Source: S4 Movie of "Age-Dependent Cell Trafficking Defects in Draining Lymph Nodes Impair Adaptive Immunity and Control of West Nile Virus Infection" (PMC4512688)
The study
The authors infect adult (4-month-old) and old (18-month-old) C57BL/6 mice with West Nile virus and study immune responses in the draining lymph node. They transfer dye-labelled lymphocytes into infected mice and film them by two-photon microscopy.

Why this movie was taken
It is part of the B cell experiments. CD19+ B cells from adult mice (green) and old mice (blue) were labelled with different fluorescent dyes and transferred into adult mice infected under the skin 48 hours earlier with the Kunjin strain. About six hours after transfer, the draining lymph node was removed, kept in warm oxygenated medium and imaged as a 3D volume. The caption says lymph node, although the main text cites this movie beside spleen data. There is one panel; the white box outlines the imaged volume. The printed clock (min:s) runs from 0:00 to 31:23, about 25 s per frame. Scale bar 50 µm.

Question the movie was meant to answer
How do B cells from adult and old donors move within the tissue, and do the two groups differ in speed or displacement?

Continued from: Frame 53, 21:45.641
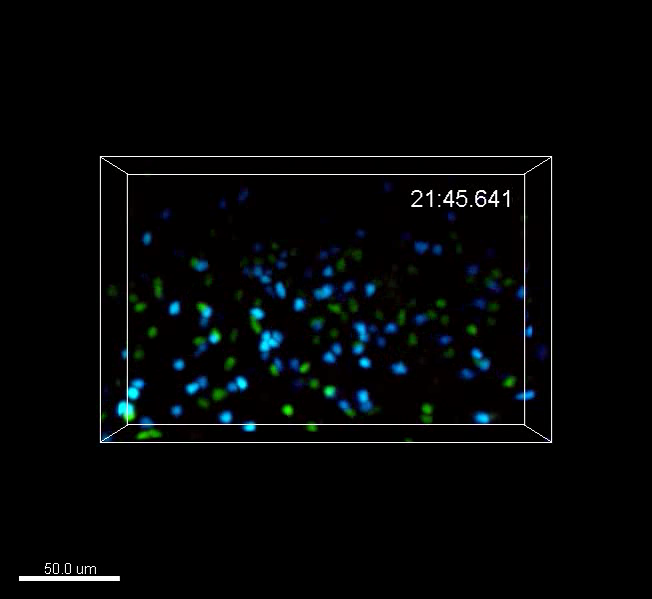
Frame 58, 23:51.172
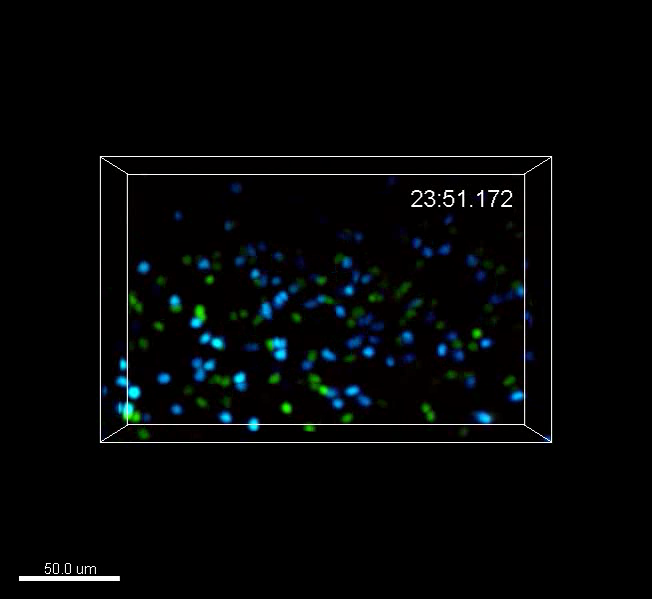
Donor B cells of both ages keep crawling, and the central old-donor clump comes apart as one member leaves toward the old-donor row above. An adult-donor cell approaches steadily over about 12 µm (5–6 µm/min) and ends against the remaining two or three. Cells therefore leave and arrive at one site, which fits a shared gap or stromal junction with turnover better than a cohesive cluster, though depth overlap could exaggerate contact.

Nearby, an adult-donor cell appears to slip past a slower old-donor neighbour, covering about 12 µm to meet another adult-donor cell. This again suggests weak adhesion.

The clearest directed run belongs to an isolated old-donor cell. It barely moves for 25 seconds, then travels almost straight, ending about 15 µm away (about 7 µm/min overall). Old B cells can thus sustain direction as well as speed, at least over two minutes. A bright adult-donor cell stays nearly still throughout, but picking these extremes cannot compare the ages.

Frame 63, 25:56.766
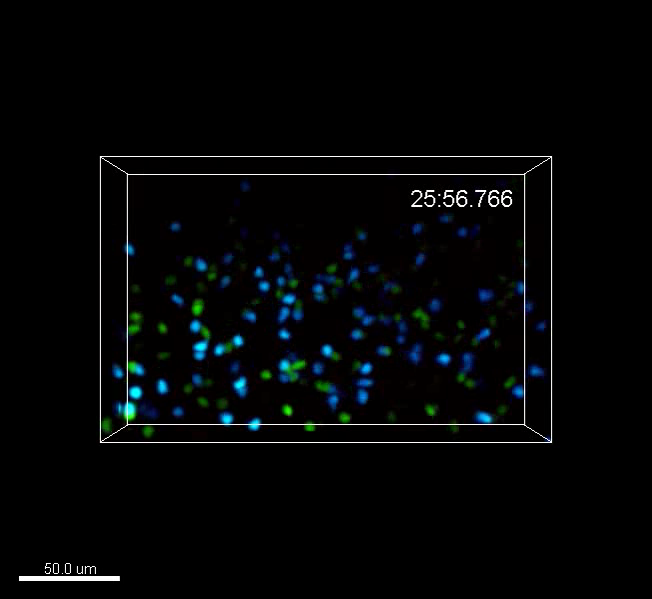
Donor B cells of both ages keep trading neighbours, and the central old-donor clump now separates while a mixed group forms nearby. One old-donor member shifts about 7 µm toward the row above, while another probably moves the opposite way, leaving about 15 µm between them. Two adult-donor cells gather around the second: one from beside the clump covers about 15 µm (near 7 µm/min), though a dimmer adult-donor cell overlaps the end of its path, and one from the far side covers about 11 µm (just over 5 µm/min). The new group lies about 10 µm from the old one, which weakens my idea of a single fixed stromal junction; crowding or a branching path could explain it, and depth overlap may exaggerate contact.

An old-donor cell near the volume's edge shifts slowly for 50 seconds, then turns and runs about 11 µm in 75 seconds, near 9 µm/min. Such a switch probably reflects repolarisation of its actin-rich front. The body carrying both dyes at the dense edge and a bright adult-donor cell stay nearly still, so both groups remain mixed in speed, with no age difference evident by eye.

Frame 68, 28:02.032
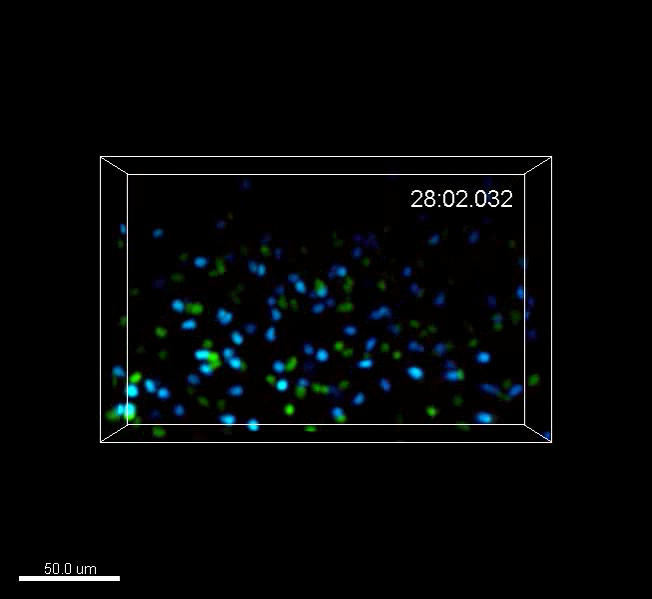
Donor B cells of both ages keep meeting and parting, and one old-donor encounter plays out in full. Two central old-donor cells about 10 µm apart draw together, merge into one elongated outline for roughly 50 seconds, then separate by a similar distance. They probably brushed past each other, although overlap in depth could look the same.

The mixed group formed earlier also loosens: its two old-donor cells end about 9 µm apart, one still beside an adult-donor cell. Another mixed group gathers toward the dense side as an adult-donor cell travels about 13 µm (near 6 µm/min) and joins adult-donor and old-donor cells. Groups dissolving and forming at different sites favour crowding or branching paths over one fixed gathering point.

Below, an old-donor cell covers much of its 7 µm early and settles against an adult-donor neighbour for over a minute. The body carrying both dyes at the dense edge and a bright adult-donor cell barely move, so speeds still vary within each group, with no age difference evident by eye.

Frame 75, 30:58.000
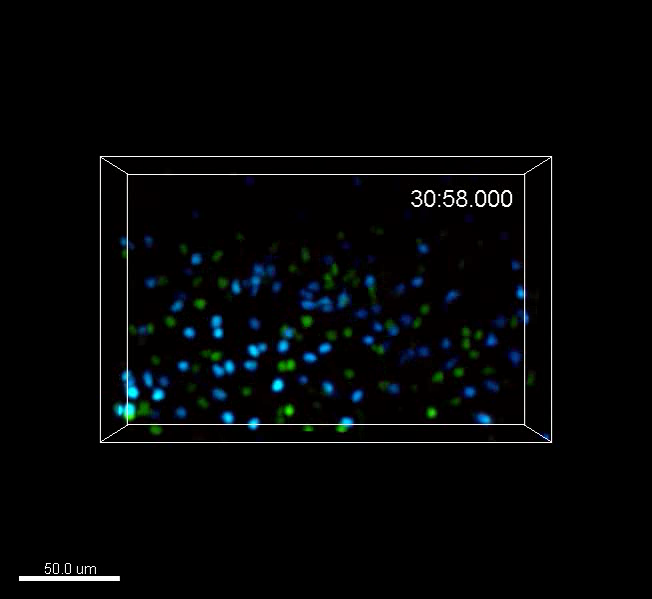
Donor B cells of both ages are still crawling after half an hour, so the explant stays able to support migration. Near the centre, two old-donor cells close from about 12 to under 5 µm in the last 50 seconds, mainly because one advances 6–7 µm.

Some contacts outlast several turns. Two adult-donor cells stay paired for about two minutes while pivoting from stacked to side by side, and a mixed-age pair at the edge shifts the same way by about 5–7 µm over nearly three minutes (near 2 µm/min). Shared paths or weak adhesion could explain these slow pairs, though depth may exaggerate contact.

The mixed group on the dense side breaks up, while old-donor cells crowd together elsewhere. Without marked follicles or stroma, that clustering cannot be called an age effect. Nearly fixed cells persist in both groups. By eye, old B cells show no obvious motility defect, but only full 3D tracks can test for a smaller difference in speed or displacement.

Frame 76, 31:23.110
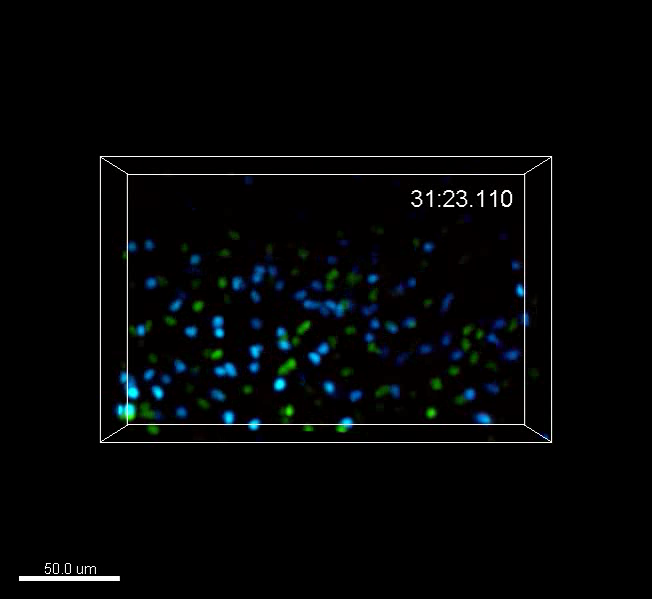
Donor B cells of both ages are still crawling when the recording ends, and the last 25 seconds show the same shape change in each group. A round adult-donor cell near the centre stretches to about 9 µm as it advances 3–4 µm, and an old-donor cell farther from the dense side draws out to about 10 µm while shifting about 4 µm. Both fit amoeboid steps, probably driven by actin at the front, though one interval is too short for a reliable speed.

Contacts still turn over: two old-donor cells close from about 9 to 6 µm, another slips off the bottom of an old-donor stack, and the adult-donor pair pivots without parting. The body carrying both dyes stays fixed.

Across 31 minutes, B cells from old donors crawl, pause and regroup much like adult ones in this young host. In projection, tracks of both groups average about 3.9 µm/min and move apart from their starting point by about 7–8 µm in 200 seconds, so a speed difference above roughly 10% is unlikely in this volume. Hidden depth motion, dim cells and tracks lost in crowds leave smaller differences open, and this movie cannot show how an aged environment would affect them.

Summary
B cells from adult and old donors share one lymph node in an infected adult host, so both meet the same stroma and chemokines. In other work, B cells use CXCR5 to enter follicles and average about 8 µm/min (PMC9627044); neither chemokine nor stroma is labelled here. At 0:00 both groups are already in the tissue and intermingled. Over 31 minutes most cells stretch, advance and round up on independent paths, probably by actin-driven amoeboid crawling. At 6:16 neighbours move in opposite directions, and a fixed body at the edge shifts by less than 1 µm all movie, so drift is not the cause. In projection, tracks average about 3.9 µm/min in both groups, slower than the picked runs of 5–7 µm/min. Fast runs occur in both: an adult-donor cell reaches about 11 µm/min by 6:16 and an old-donor cell about 9 µm/min by 15:03. Cells also pause, and groups form and dissolve: an old-donor column splits by 13:23, and another folds into a clump by 21:45 that separates by 25:56. Some pairs last minutes, and cells still crawl at 31:23.

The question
The movie answers this for motion in projection. B cells of both ages crawl, pause, turn and pass one another with little shared direction; net drift of either group is below 0.5 µm/min. Mean speeds match (about 3.9 µm/min each), as do displacements over 200 seconds (medians about 7.3 µm for old and 7.7 µm for adult). The longest runs also match, about 18–19 µm in 125 seconds in each group. A speed difference above roughly 10% is therefore unlikely here, and there is no sign of a large motility defect intrinsic to old B cells. Smaller differences remain open: depth motion is hidden, adult-donor cells are dimmer, crowding breaks or swaps tracks, and this is one volume. Full 3D tracks from several nodes are needed.

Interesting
1. Cells along the lower margin are slower whatever their donor: about 2.5 µm/min for old and 2.8 for adult, against about 4.1 elsewhere. Several there barely move all movie, and one fixed body at the dense corner carries both dyes. They could be damaged, held by stroma or engulfed by macrophages, and the border also cuts tracks short. I am confident of the slowing, not its cause. Test with viability dye and CD169 labelling.

2. Old-donor cells repeatedly gather in the central region (6:16, 13:23, 21:45), then disperse. Branching stroma or crowding could cause this, and depth overlap exaggerates it. Confidence is low. Test by labelling follicular stroma, swapping dyes and comparing same-age contacts with randomised positions.

3. The sparse region opposite the dense lower side shows fewer labelled cells of both ages at 31:23 than at 0:00, but the dense side gains few or none. Detected cells fall overall and adult-donor cells dim, so fading or depth movement probably explains much of it, although a weak drift toward the dense side also exists. Confidence that cells relocate is low. Test net track direction against labelled follicles, with and without CXCR5 blockade, using fixed reference beads.

